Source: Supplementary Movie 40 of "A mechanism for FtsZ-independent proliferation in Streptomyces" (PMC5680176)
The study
The authors delete ftsZ, the gene for the central bacterial cell division protein, in the filamentous bacterium S. venezuelae. They use time-lapse microscopy to compare mutant and wild-type cells and to follow what happens to mycelium after mechanical or enzymatic damage.

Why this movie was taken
It belongs to a set on the location of DivIVA, a protein that drives formation of the tip-elongation complex. Cells carrying a DivIVA-mCherry fusion were loaded into a CellASIC ONIX microfluidic chamber with TSB medium. The set includes mechanically made ΔftsZ fragments and wild-type spores; this one is probably ΔftsZ fragments, but the strain is not confirmed. Red should be DivIVA-mCherry (500 ms exposure); the blue and black image is probably the transmitted-light view in false colour. Single panel, 13 frames. The paper gives 5–15 min between images in general; the exact interval here is unknown and no clock is printed. The red bar has no printed length.

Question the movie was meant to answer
Where is DivIVA-mCherry in the cells over time, and how does its position relate to any change in the cells?

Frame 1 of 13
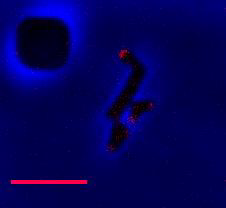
Streptomyces grows by tip extension: DivIVA, a coiled-coil protein, assembles on the membrane at the hyphal pole and recruits the machinery that inserts new peptidoglycan there, while the lateral wall stays largely inert. New tips and branches normally begin where a new DivIVA cluster forms. Without FtsZ, hyphae make no cross-walls, but they need not be one open tube: in a S. coelicolor ftsZ mutant, cross-membranes still divide the cytoplasm and are thought to keep broken hyphae from bleeding out (PMC4909990). If these are ΔftsZ fragments, as is likely, any surviving piece would still need to seal its break and keep or rebuild a growth zone. The experiment asks where DivIVA-mCherry sits as that plays out in fresh medium.

At the start, the cells are short, bent pieces, already polarized but unequally. The longest carries a compact, bright DivIVA-mCherry cluster at one end only, probably an established tip, while its other end has none that stands out and could be the broken side. A shorter piece, touching or narrowly joined to it, has a weak cluster at its far end. The small separate fragment has faint signal at both ends. Sparse signal along the cell bodies exceeds that in the empty medium, but it is weak and patchy, so a diffuse pool of DivIVA is uncertain. A single frame cannot show which poles are growing, or which pieces are alive. The large square is probably a chamber support pillar.

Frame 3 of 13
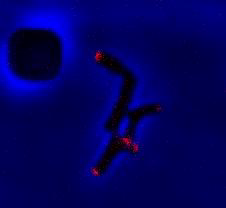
All three pieces are alive and lengthening from their DivIVA-mCherry-marked ends, as expected if DivIVA is directing wall insertion there. After allowing for drift of the whole field, the longest cell's bright pole has moved outward by roughly a quarter of the bar, while its bend has stayed nearly put and its older segment swivels slightly without lengthening. New wall is therefore probably being added at that one pole, with the cluster riding on the advancing apex.

The small fragment grows from both ends as slender hyphae. Its outer tip is displaced about as far as the bright one despite weak signal, but the whole fragment also shifts, so this is not yet a clean test of whether cluster brightness predicts speed. Its inner cluster strengthens until it matches the longest cell's, as that tip grows up against the shorter piece. The shorter piece extends at its far pole, where the cluster has also strengthened, and pushes a short side branch out beside the small fragment's inner tip. Faint signal on that flank at the start, which I treated as near noise, may have been an early branch focus. The two clusters there are close, so contact is likely but fusion is not shown.

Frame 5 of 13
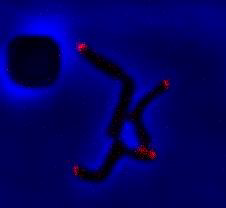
All the marked tips keep extending at a fairly even pace, and the wall behind them stays fixed, which strengthens the case for growth confined to DivIVA-marked poles. In the longest cell, the arm carrying the cluster is about half as long again, while the segment from its bend to the unmarked end keeps its length. That end still gains neither a cluster nor new wall.

The shorter piece's far tip has turned sharply. Its new bend lies where the tip was before, so the path of the apex is preserved in the wall, probably because the DivIVA-directed growth zone shifted off-axis.

The small fragment's outer tip advances about as fast as the other two, and its DivIVA-mCherry signal brightens only late. That arm also swings, perhaps pushed by growth against its neighbour. The two clusters beside the side branch overlap briefly, then resolve again, so they probably belong to separate tips meeting or crossing rather than fusing.

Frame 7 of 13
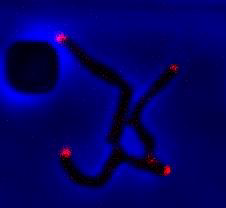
The DivIVA-marked apices keep building hyphae while the older wall serves as a fixed record of their paths. After correcting for drift, the longest cell's tip and the far tips of the other two pieces advance by similar distances. In the longest cell, the new stretch is narrower than the wall behind it, probably because the size of the polar growth zone sets hyphal width. Its bend and unmarked end remain unchanged. That tip now reaches the pillar's corner and its cluster brightens. The pillar's halo carries almost no fluorescence, so more DivIVA has probably gathered at the apex, though a focus change could contribute.

The shorter piece's apex continues turning the same way, so its earlier sharp turn is becoming a smooth hook. This suggests a sustained off-axis bias in wall insertion, while its cluster brightens.

The side-branch cluster also intensifies and pulls away from the weaker one. The weaker cluster, probably the small fragment's inner tip, advances only about half as far as the free tips, and the arm behind it now bends. Contact with the side branch may be obstructing it, although the exact ownership of these overlapping tips is uncertain.

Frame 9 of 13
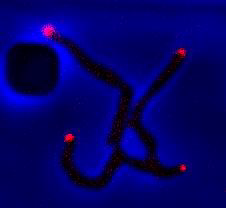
All four free tips keep building wall behind an apical DivIVA-mCherry cluster, but growth slows: the longest cell's tip advances only about half as far as in the previous interval and the shorter piece's far tip about two thirds as far. The side branch hardly changes pace. Clusters at the longest cell's tip and the small fragment's outer tip brighten over the same time, so more DivIVA at an apex does not mean faster extension.

The small fragment's inner tip appears to have stalled. Its cluster, pressed against the side branch, nearly disappears, the arm behind it stops lengthening, and only one hypha emerges beyond the contact. Obstruction may have slowed wall insertion and let the tip complex disperse, although the tip could also have slid above or below its neighbour and lost focus. The side branch grows on past this crossing.

The shorter piece's hook stops tightening, and its tip now grows nearly straight, while the side branch of the same cell curves the opposite way. This argues against a fixed handedness of wall insertion and fits local steering at each apex.

Faint cell-body signal rises in all pieces, so a diffuse DivIVA pool is possible, but changed display scaling would look the same. The longest cell's unmarked end stays inert.

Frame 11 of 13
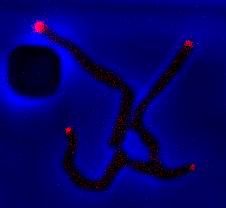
The polar growth zones can re-aim themselves: the shorter piece's hooked tip reverses its turn, so the newest wall bends outward and the hook becomes a shallow S. Its DivIVA-mCherry cluster stays at the apex throughout. The earlier "sustained off-axis bias" was therefore temporary; wall insertion has probably shifted to the other flank of the tip, though a mechanical push cannot be excluded.

After correcting for drift, all four free tips still extend but slow further, the hook tip and side branch adding slightly less wall than the others. DivIVA-mCherry weakens at the side branch and then at the hook tip, but both keep growing. Less DivIVA per cluster, bleaching or focus could each explain this, so dimming need not mean lost activity. The longest cell passes the pillar with a strong cluster, now bright enough to saturate the display, so further gains there are hard to judge. Because it stays bright while the others dim, one overall change in display cannot explain both.

No second hypha or cluster emerges where the small fragment's inner tip met the side branch, which favours a lasting stall. The longest cell's unmarked end remains inert.

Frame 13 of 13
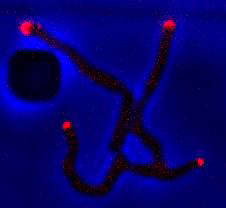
All four DivIVA-marked tips keep extending, and the longest cell's apex now has a possible forerunner of a branch. A faint DivIVA-mCherry focus appears just behind its main cluster, near where the apex was earlier in this interval, on the outside of a slight turn. In S. coelicolor, tip clusters split and leave small foci on the wall that later start branches (PMC3297577). Here it shows in a single frame and no bulge follows, so its fate is unknown.

The small fragment's outer arm swings abruptly toward the longest cell at the end, by about 15 degrees. Its bend opens and its flank now meets that cell, so most of the tip's displacement is passive. Growth strain released as touching hyphae pushed on each other could cause this, as could a change in medium flow; the side branch shifts with it.

All clusters brighten together, along with background speckle, which suggests an imaging change. The longest cell's unmarked end never gains a cluster or lengthens. Growth thus stays with DivIVA-marked poles throughout, although this correlation alone cannot show that DivIVA causes it.

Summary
Streptomyces hyphae grow by adding wall at their poles, where DivIVA recruits the tip-elongation machinery; older wall stays largely inert. No clock is shown; at 5–15 min per frame, the 12 intervals would span about 1–3 h. At frame 1, three short pieces already carry DivIVA-mCherry at some ends. By frame 3 all lengthen from marked poles, and a side branch emerges from the shorter piece. By frame 13, the longest cell's growing arm is about five times its initial length or more, while its segment from bend to unmarked end is unchanged. The shorter piece's tip curls into a hook (frames 3–7), grows nearly straight, then reverses (frames 10–13). The small fragment's inner tip comes up against the shorter piece and its side branch by frames 3–4; its arm stops lengthening by about frame 7, and its cluster is gone by frame 8. Its outer arm swings at frame 13, cause unknown. Tips advance less per frame after frame 7, although the clusters of the longest cell and the small fragment's outer tip grow several-fold brighter over the movie.

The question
The movie partly answers it. DivIVA-mCherry sits mainly in compact clusters at hyphal apices and stays there as they advance (frames 1–13). Extension coincides with marked poles. The longest cell is the clearest comparison: its marked end elongates and its unmarked end does not. Cluster brightness does not predict speed. Faint flank signal at frame 1 may precede the side branch at frame 3, but it is near noise; in companion Movie 39, faint lateral foci clearly precede branches. Fading of the inner cluster accompanies an apparent stall (frames 7–11). The small focus behind the longest cell's tip at frame 13 has no known outcome. The movie cannot show that DivIVA causes growth, and neither the ΔftsZ identity nor which ends were broken is confirmed.

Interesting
1. The small fragment's inner tip apparently stops at a neighbouring hypha and loses its cluster. Physical obstruction may disassemble the tip complex. Contact alone is not enough, however: in companion Movie 38 a tip crosses its own hypha and grows on with its cluster. Confidence is low to moderate, because tip ownership is ambiguous and the tip may have left focus. Z-stacks, two-colour strains and tips grown into microfabricated barriers would test this.

2. The shorter piece's apex reverses its turn while keeping its cluster, so tips can re-aim. DivIVA may shift across the apex before the turn, or contact forces may bend the tip. The reversal is clear, its cause uncertain. Super-resolution DivIVA imaging with fluorescent D-amino acid labelling of new wall could separate these.

3. All four free tips advance roughly a third to a half less per frame after frame 7 than over frames 3–7, although clusters end bright. A shared limit, such as nutrient supply or light damage, could slow growth independently of DivIVA. Confidence is low to moderate, because frame intervals may be uneven. Timestamps, varied exposure and varied medium flow would test it.

